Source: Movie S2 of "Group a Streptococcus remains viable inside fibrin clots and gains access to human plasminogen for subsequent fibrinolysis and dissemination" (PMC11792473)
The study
The authors enclose Streptococcus pyogenes in fibrin clots made in a dish from human fibrinogen and thrombin, and film bacteria and clot over hours to test how access to human plasminogen (hPg, the host precursor of the protease plasmin) and bacterial streptokinase affect them.

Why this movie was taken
It is the condition in which hPg (7 µg/mL) was mixed with the bacteria for 5 min before the clot was formed; a companion movie has hPg added after clot formation. The bacteria are the wild-type skin-tropic isolate AP53 (labelled R+S-, natural inactivation of CovS), with streptokinase intact. Loose bacteria were washed away and Todd-Hewitt broth was added before filming at 37°C, 5% CO2. Left panel: transmitted light (DIC), grey; it is almost black in the first frame, and the paper does not say why. Right panel: green fluorescence, fibrin labelled with DyLight 488 after clotting; the bacteria were not deliberately labelled. One frame every 10 min, printed clock 0 to 560 min. Scale bars 50 µm.

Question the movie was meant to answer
What, if anything, happens to the labelled fibrin and to the bacteria when hPg was supplied before clotting, and when?

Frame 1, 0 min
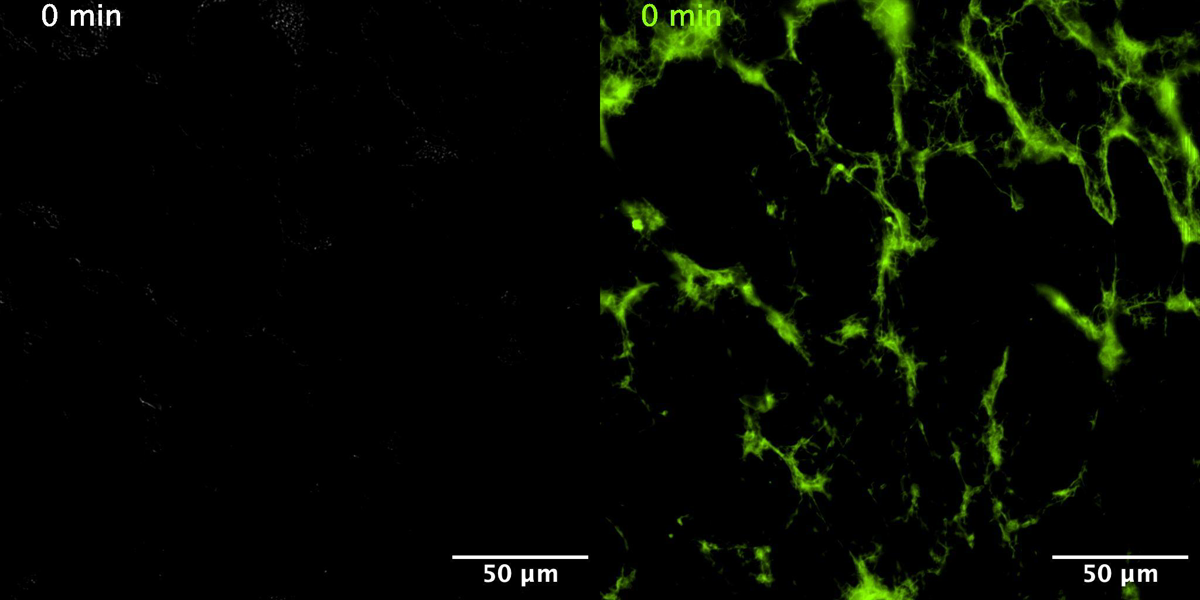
The system is a fibrin clot holding group A streptococci that may carry the means to dissolve it. Thrombin trims fibrinogen into monomers that polymerise into fibres and bundles. Plasminogen is inactive until an activator such as streptokinase, secreted by the bacteria, turns it into plasmin activity that cuts fibrin. From other work, AP53 captures human plasminogen on its M protein, PAM, where streptokinase activates it efficiently, and CovS loss tends to raise streptokinase and lower the protease SpeB. The five-minute premix probably loads bacteria with plasminogen and spreads it through the clot, so the test is whether lysis starts from within, and how soon.

At 0 min substantial fibrin is present, as thick bundles and clumps fringed with fine fibres, but it is a broken network with unlabelled spaces tens of micrometres wide. These gaps could reflect uneven polymerisation, washing, poor label penetration or digestion already under way; with no earlier image, one frame cannot decide. Time zero is the start of filming, not of plasminogen exposure.

Bacteria cannot be counted in the nearly black transmitted-light panel. Its few speckled patches coincide with fibrin clumps and may be trapped cocci or refractile fibrin. Growth and lysis must be judged from later frames.

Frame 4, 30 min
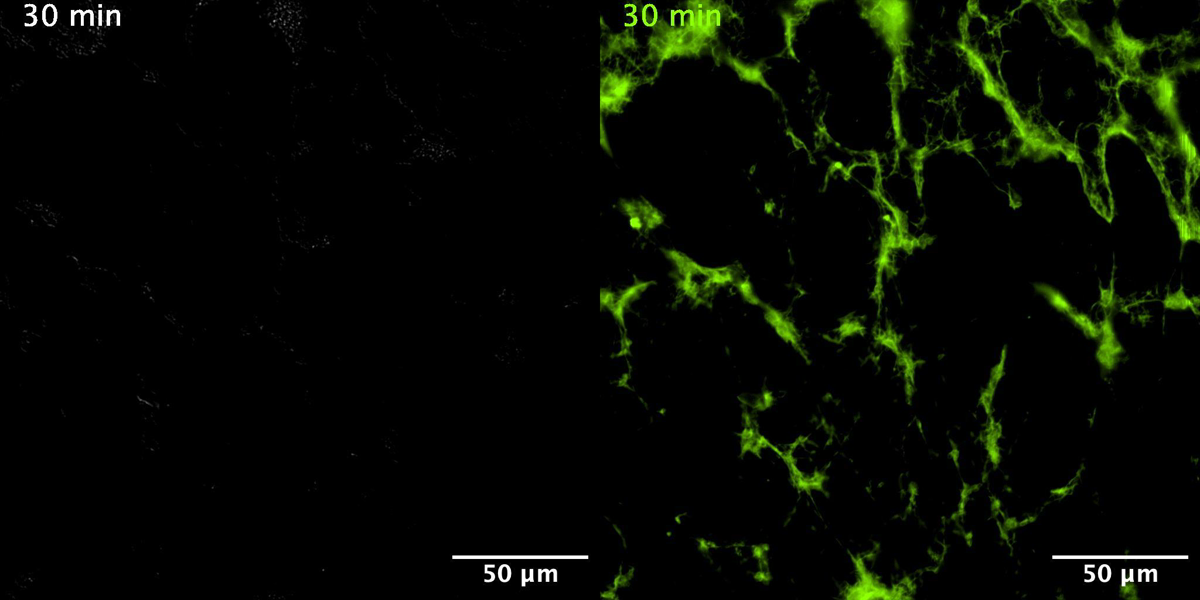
The labelled fibrin holds steady through the first half hour. Thick bundles, fine side fibres and even small isolated islands keep their shape and connections, and the gaps do not widen. Thin fibres should be among the first to go if plasmin were cutting quickly, so their survival argues against rapid lysis during this interval. It also weakens the idea that the gaps are being actively digested now, although they could have opened before filming, and slow cleavage that leaves fibres standing would not show.

Plasminogen supplied early is therefore not enough for immediate visible breakdown here. Probably the bacteria, newly placed in fresh broth, have yet to build up enough streptokinase, or too little active plasmin is bound to the fibrin; the movie measures neither.

A few faint extra specks appear in transmitted light, but they are too weak to separate bacterial growth from a slight change in focus or contrast.

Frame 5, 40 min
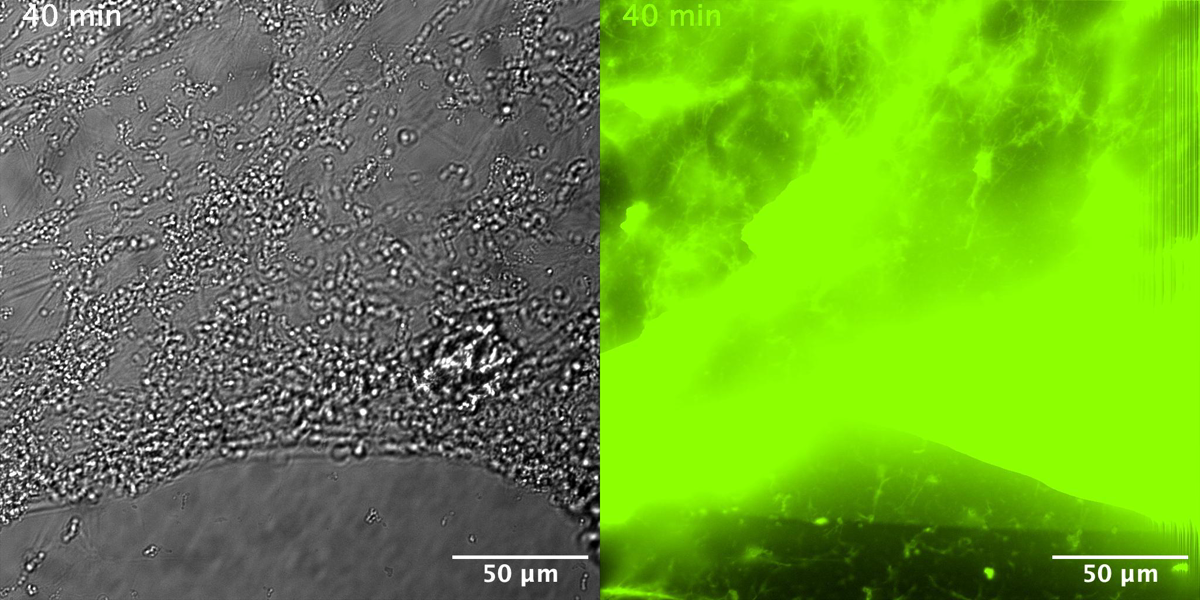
The movie now shows a different clot view, so no change in the clot between 30 and 40 min can be read. None of the fibres or bacterial speckles seen up to 30 min can be found again, whereas the same structures had matched almost perfectly before. Background that was black is now grey in transmitted light and bright in fluorescence, so field or focal plane and the exposure or display scaling all probably changed together. Real sliding, folding or lysis of the clot cannot be excluded for the unseen interval, but nothing here supports it.

The fibrin here is thick enough to saturate much of the field, ending at a free edge beyond which only thin strands and specks lie on a dimmer floor. Streptococci are plentiful as beads, chains and dense clusters caught at several depths, packed up to a smooth curved boundary, with only a few beyond it. Ten minutes is too short for growth to have produced them, so they were trapped when the clot formed or soon after.

The network seen up to 30 min is therefore no baseline for lysis in this view. This frame is, with the limit that saturated fibrin can lose much material without dimming.

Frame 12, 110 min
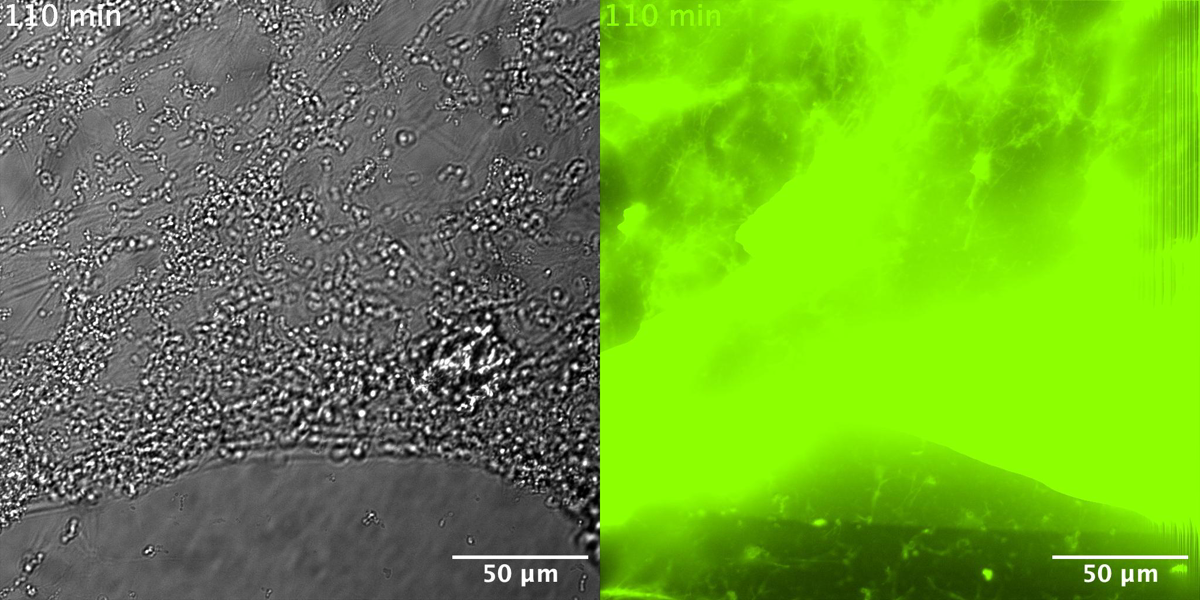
The clot and its bacteria are mechanically at a standstill from 40 to 110 min. The sheet's edge does not retreat, the fine fibrin strands beyond it keep their shape and place, and the bacteria move by less than half a micrometre. Those strands are the best evidence against fast lysis, because the sheet is saturated and could lose much fibrin without dimming.

One thing does change: from about 80-90 min diffuse fluorescence begins to rise, both in the sheet's dimmer patches and over the floor outside its edge, where it is up by nearly half at 110 min. That is the opposite of fibrin loss in place. It could be labelled fragments leaving fibres that still stand, unbound dye redistributing, or a change in detection, and the movie cannot separate them.

The streptococci keep the same chains, clusters and curved border, with no clear gain in number. In rich broth at 37°C, group A streptococci commonly double in about an hour or less, so these cells are probably in lag or growing slowly, which would also limit new streptokinase. Growth out of focus could be missed.

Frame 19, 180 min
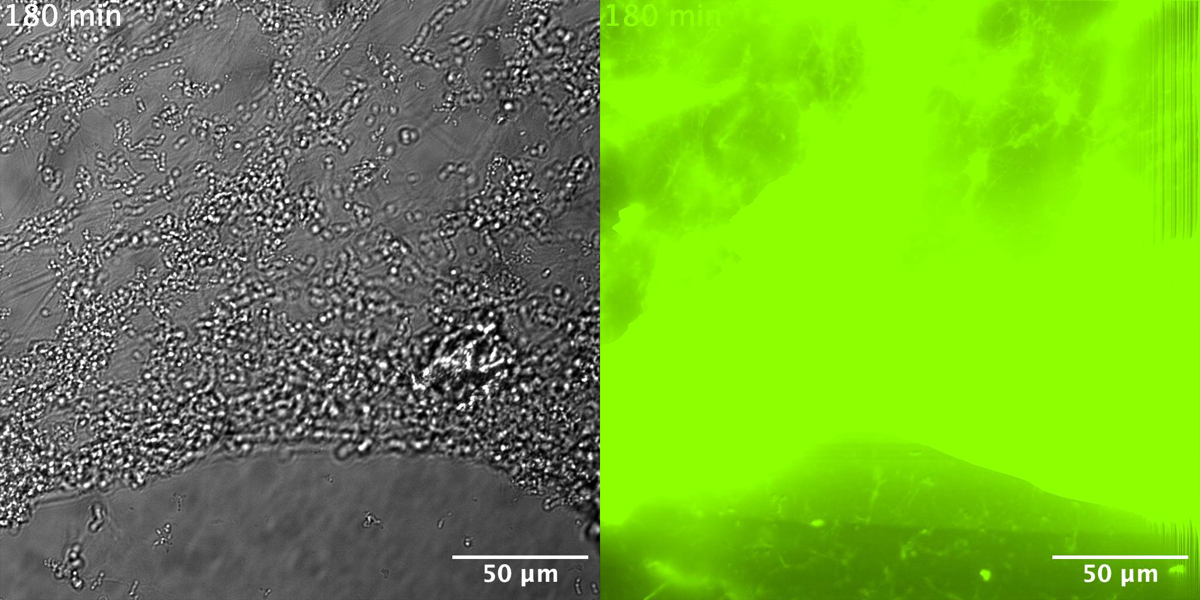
The clot begins to come loose at about 170 min, before any fibrin is seen to thin. Bacteria along its free border, still for two hours, start to slide together toward the refractile clump and by 180 min have travelled about 3-5 µm, while cells on the floor stay put, so this is the clot moving and not the stage. At the free end, a fibrin strand beyond the edge bends and shifts in the last 10 min, and chains hanging beside it swing and drop into focus. Probably some anchoring fibres have been cut or have detached, and tension stored in the rest pulls the clot along; other work shows fibrin fibres form under strain that plasmin releases (PMC4340865).

Diffuse fluorescence keeps rising through and around the clot, faster after about 150 min, while the fine central strands outside the edge hold their positions and lose contrast. Labelled fragments freed by plasmin would do this and would fit the loosening, but redistributing dye or changing detection could too, and saturation hides loss within the sheet.

The streptococci otherwise keep their arrangement. The chains that look larger by 180 min are settling and turning into focus, so they are no evidence of growth, and three hours without clear increase suggests slow growth or a long lag.

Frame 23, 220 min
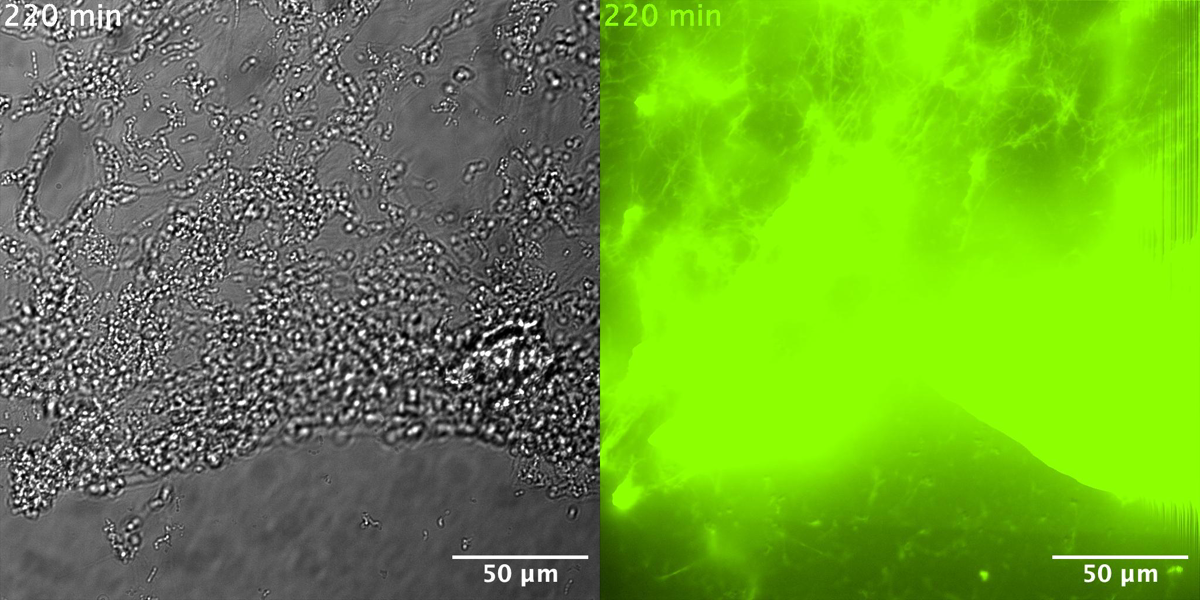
The clot is now giving way, with motion leading and fibrin loss following. The collective slide of bacteria speeds up after 190 min to about 5-7 µm per 10 min and is then steady, carrying the free end some 27 µm, the border about 22 µm and the refractile clump about 15 µm by 220 min. Because the free end travels farther than the clump, the clot is shortening as well as being pulled from beyond the field. Fluorescence peaks near 190 min, then falls, fastest from 210 to 220 min, when fine fibres emerge from the haze across the upper clot. The sheet's lower edge pulls back by up to roughly 15 µm, and the strand beyond the free end swings and fades without yet disappearing. Cells and specks farther out stay put, so the whole field is not drifting.

Plasmin probably severs load-bearing fibres, releasing tension so the survivors recoil and carry their streptococci along; without platelets, active contraction is unlikely. The streptococci are drawn into cords with gaps opening between them, mostly rearrangement rather than clear growth. Freed fragments could be diffusing away, but passive detachment or clot moving through focus could also dim the fluorescence, and neither plasmin nor streptokinase is measured.

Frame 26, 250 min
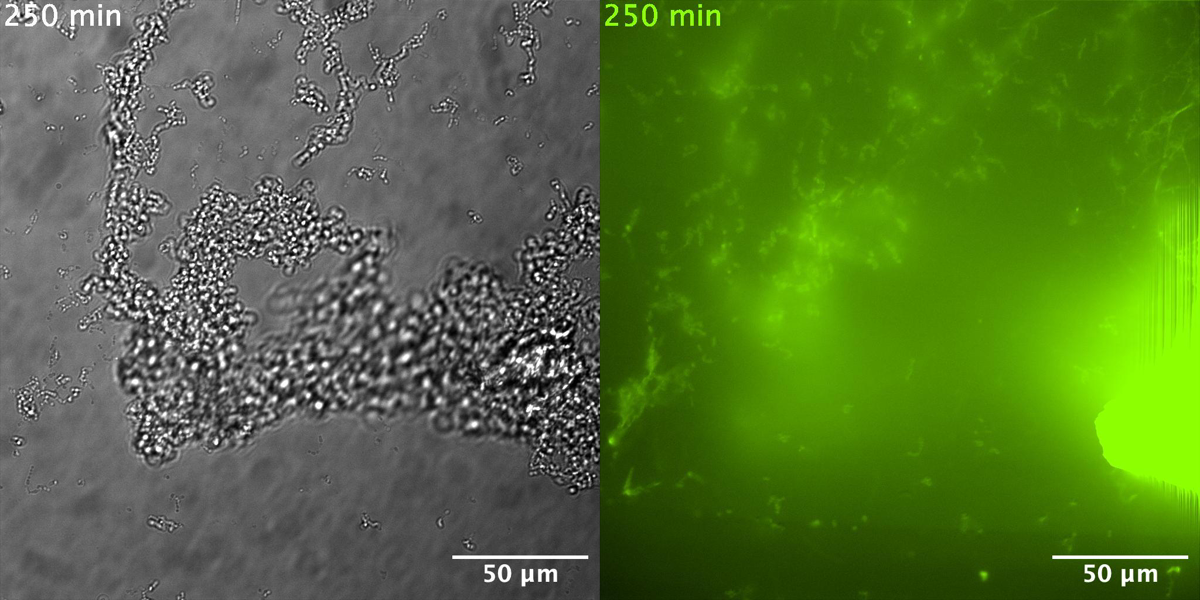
The fibrin network is collapsing into near-complete lysis. Thinning is still partial at 230 min, then most of the sheet and its fibres disappear by 250 min, leaving one intense remnant near the refractile clump and scraps at the far side. Stationary outlying specks stay visible, so a change of focus or exposure cannot explain it, and plasmin becomes by far the likeliest cause. Such acceleration fits known feedback, in which lysing fibrin keeps exposing C-terminal lysines that favour plasminogen activation (PMC3891004), though detachment may remove some clot whole. The haze also fades, probably as soluble fragments disperse and less bright clot lies out of focus.

As their scaffold fails, the streptococci gather into dense cords and clumps separated by cleared spaces, and the mass's free end is drawn in by roughly 40 µm. Recoiling residual fibres and cell-to-cell adhesion could both pull; growth cannot be separated from this packing. Not all cells follow: as the free end withdraws it leaves a small cluster and scattered short chains lying on the floor, and the far-side scrap of fibrin sits on that cluster. Elsewhere short curved remnants partly match bacterial clusters, suggesting fibrin fragments or dye held on cell surfaces.

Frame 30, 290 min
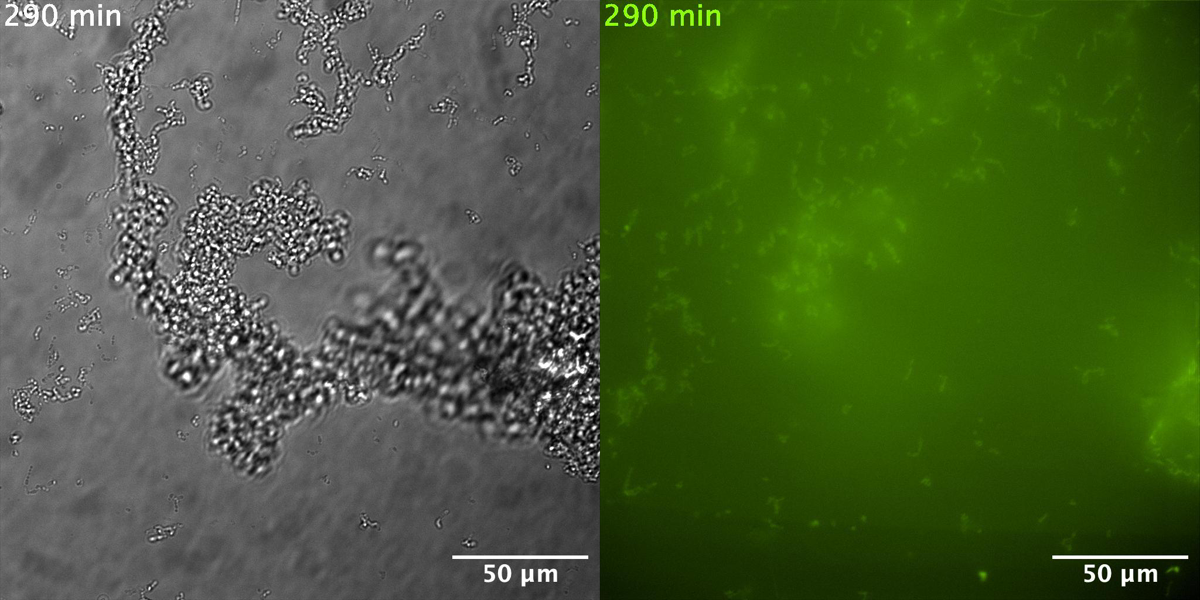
Lysis runs almost to completion here, as the last dense fibrin remnant by the refractile clump shrinks by 260 min, falls out of saturation to a hollow, bright-rimmed body by 270 min, and is a faint outline by 290 min. The remnant is also pulled partly out of the field with its bacteria, but that cannot explain the dimming of what stays in view. Plasmin is probably finishing the job. The lingering rim could be label concentrated near the clot surface or fibrin held against bacteria.

The streptococci move while fibrin disappears and nearly stop when little is left: the mass's free end is drawn in up to about 40 µm, mostly by 270 min, and a bacterial bridge snaps. This timing favours recoiling fibrin over growth as the driving force. The clumps then persist with little visible fibrin, so cell-to-cell adhesion or a thin residue probably holds them. A few short chains are loose, however: some newly come to rest on the cleared floor, and one seen at 270 min has gone by 290 min, so lysis frees a small number of streptococci while most stay clumped. No clear increase in cell number is visible.

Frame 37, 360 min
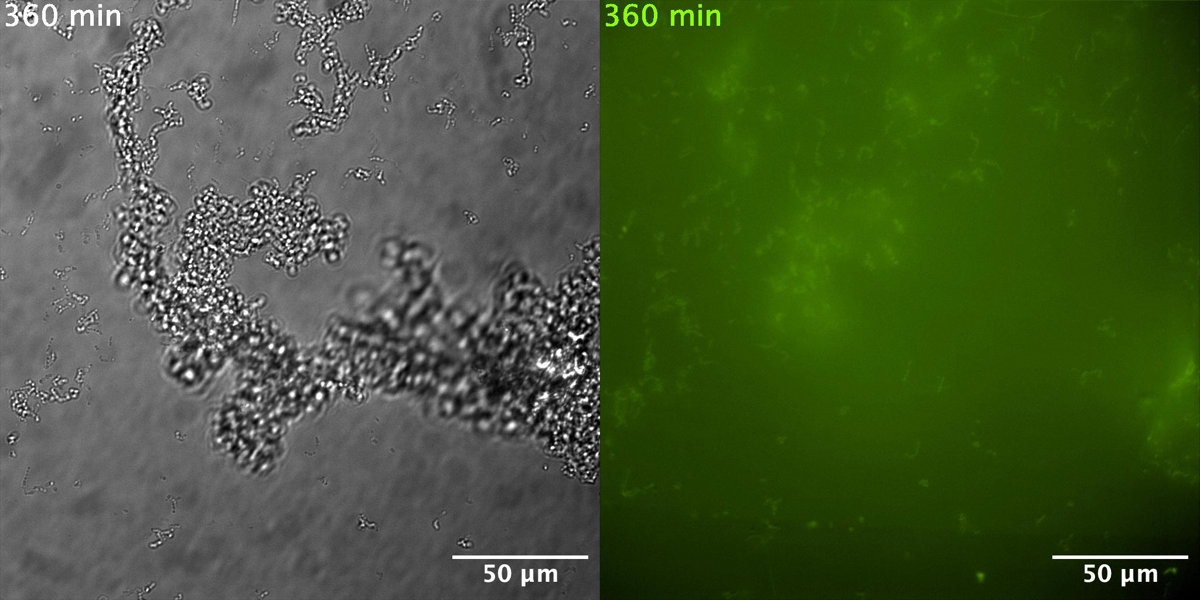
The clot has reached a late plateau, with slow loss of its last fibrin and almost no mechanical change. The residual fibrin rim by the refractile clump fades mostly before about 320 min, then lingers as a weak streak. Plasmin probably has little exposed substrate left, though outlying marks also dim slightly, so photobleaching may contribute.

The streptococci hold their clumps and cords, and even the protruding lobes shift by only about 2-3 µm, as expected once little tensioned fibrin remains. Cohesion without a visible network strengthens the case for cell-to-cell adhesion, although a thin fibrin residue could still bind them. An occasional loose chain still comes and goes beside the lobes, so a few cells are free, but the clumps shed no visible mass. Many short fluorescent marks match isolated bacterial chains and outlast the clot, suggesting dye or fibrin(ogen) fragments on cell surfaces rather than surviving network.

No clear growth appears in another 70 min, even among sparse, well-resolved chains. Six hours of broth makes a simple lag less likely; these cells may be growth-arrested or damaged, but viability is not measured.

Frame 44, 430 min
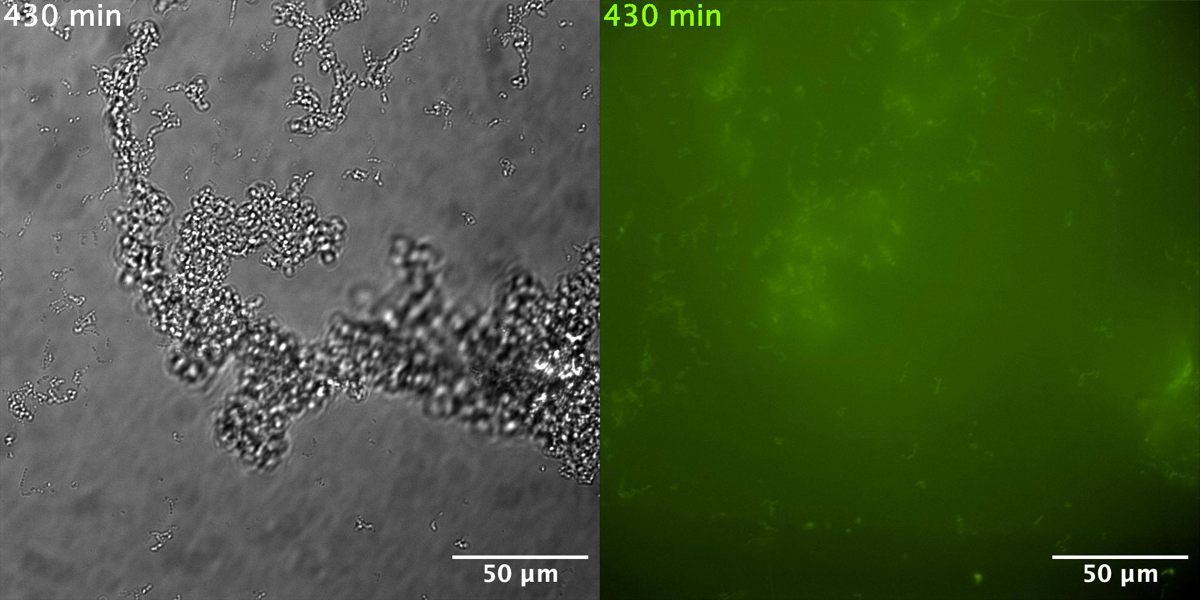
The clot and its bacteria stay on the plateau from 360 to 430 min, with lysis effectively finished in this field. The weak fibrin streak by the refractile clump persists with little change, so the slow loss noted earlier has nearly stopped. That material may be folded or packed where plasmin cannot reach it, or plasmin activity may have run down; the movie cannot tell which. The slight general fading fits photobleaching or dispersal of soluble label as well as digestion.

The streptococcal cords and clumps neither loosen nor tighten, apart from a drift of a few micrometres at the protruding knob. If a thin fibrin residue were their main glue, any plasmin still active should gradually have freed cells, so their integrity modestly favours cell-to-cell adhesion. Sparse chains also remain the same size, which strengthens the case for growth arrest, whether from damage, light exposure or local conditions, though death is not shown.

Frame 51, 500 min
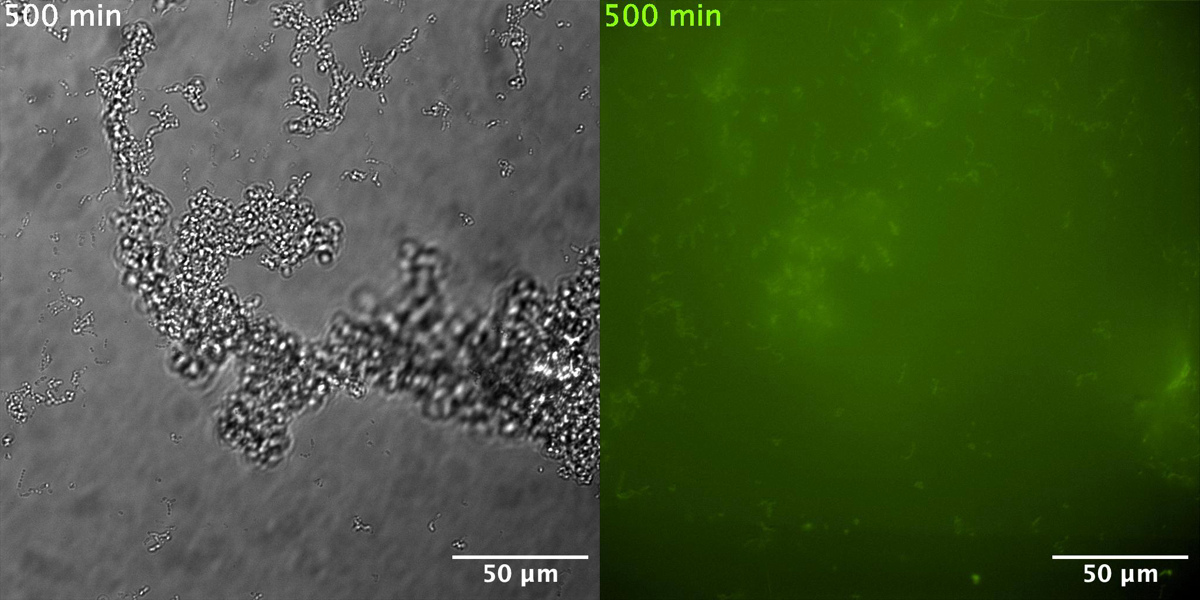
The clot and its streptococci remain on the plateau from 430 to 500 min, with no new lysis, growth or dispersal evident. The weak fibrin streak by the refractile clump neither shrinks nor clearly dims, so this leftover is either protected from plasmin or no longer meets enough active enzyme. Its persistence also shows that bleaching is slow at this imaging rate, which makes bleaching a poor explanation for the rapid fibrin loss between about 200 and 290 min.

The bacterial cords keep their outlines and junctions, and the lower lobe shifts by at most a couple of micrometres, so little tension is probably left to release. Sparse chains still show no added cells after more than eight hours in broth. That fits arrest or damage better than a lag, but viability remains untested. The label matching these chains also stays, as expected for dye or fragments bound to cell surfaces.

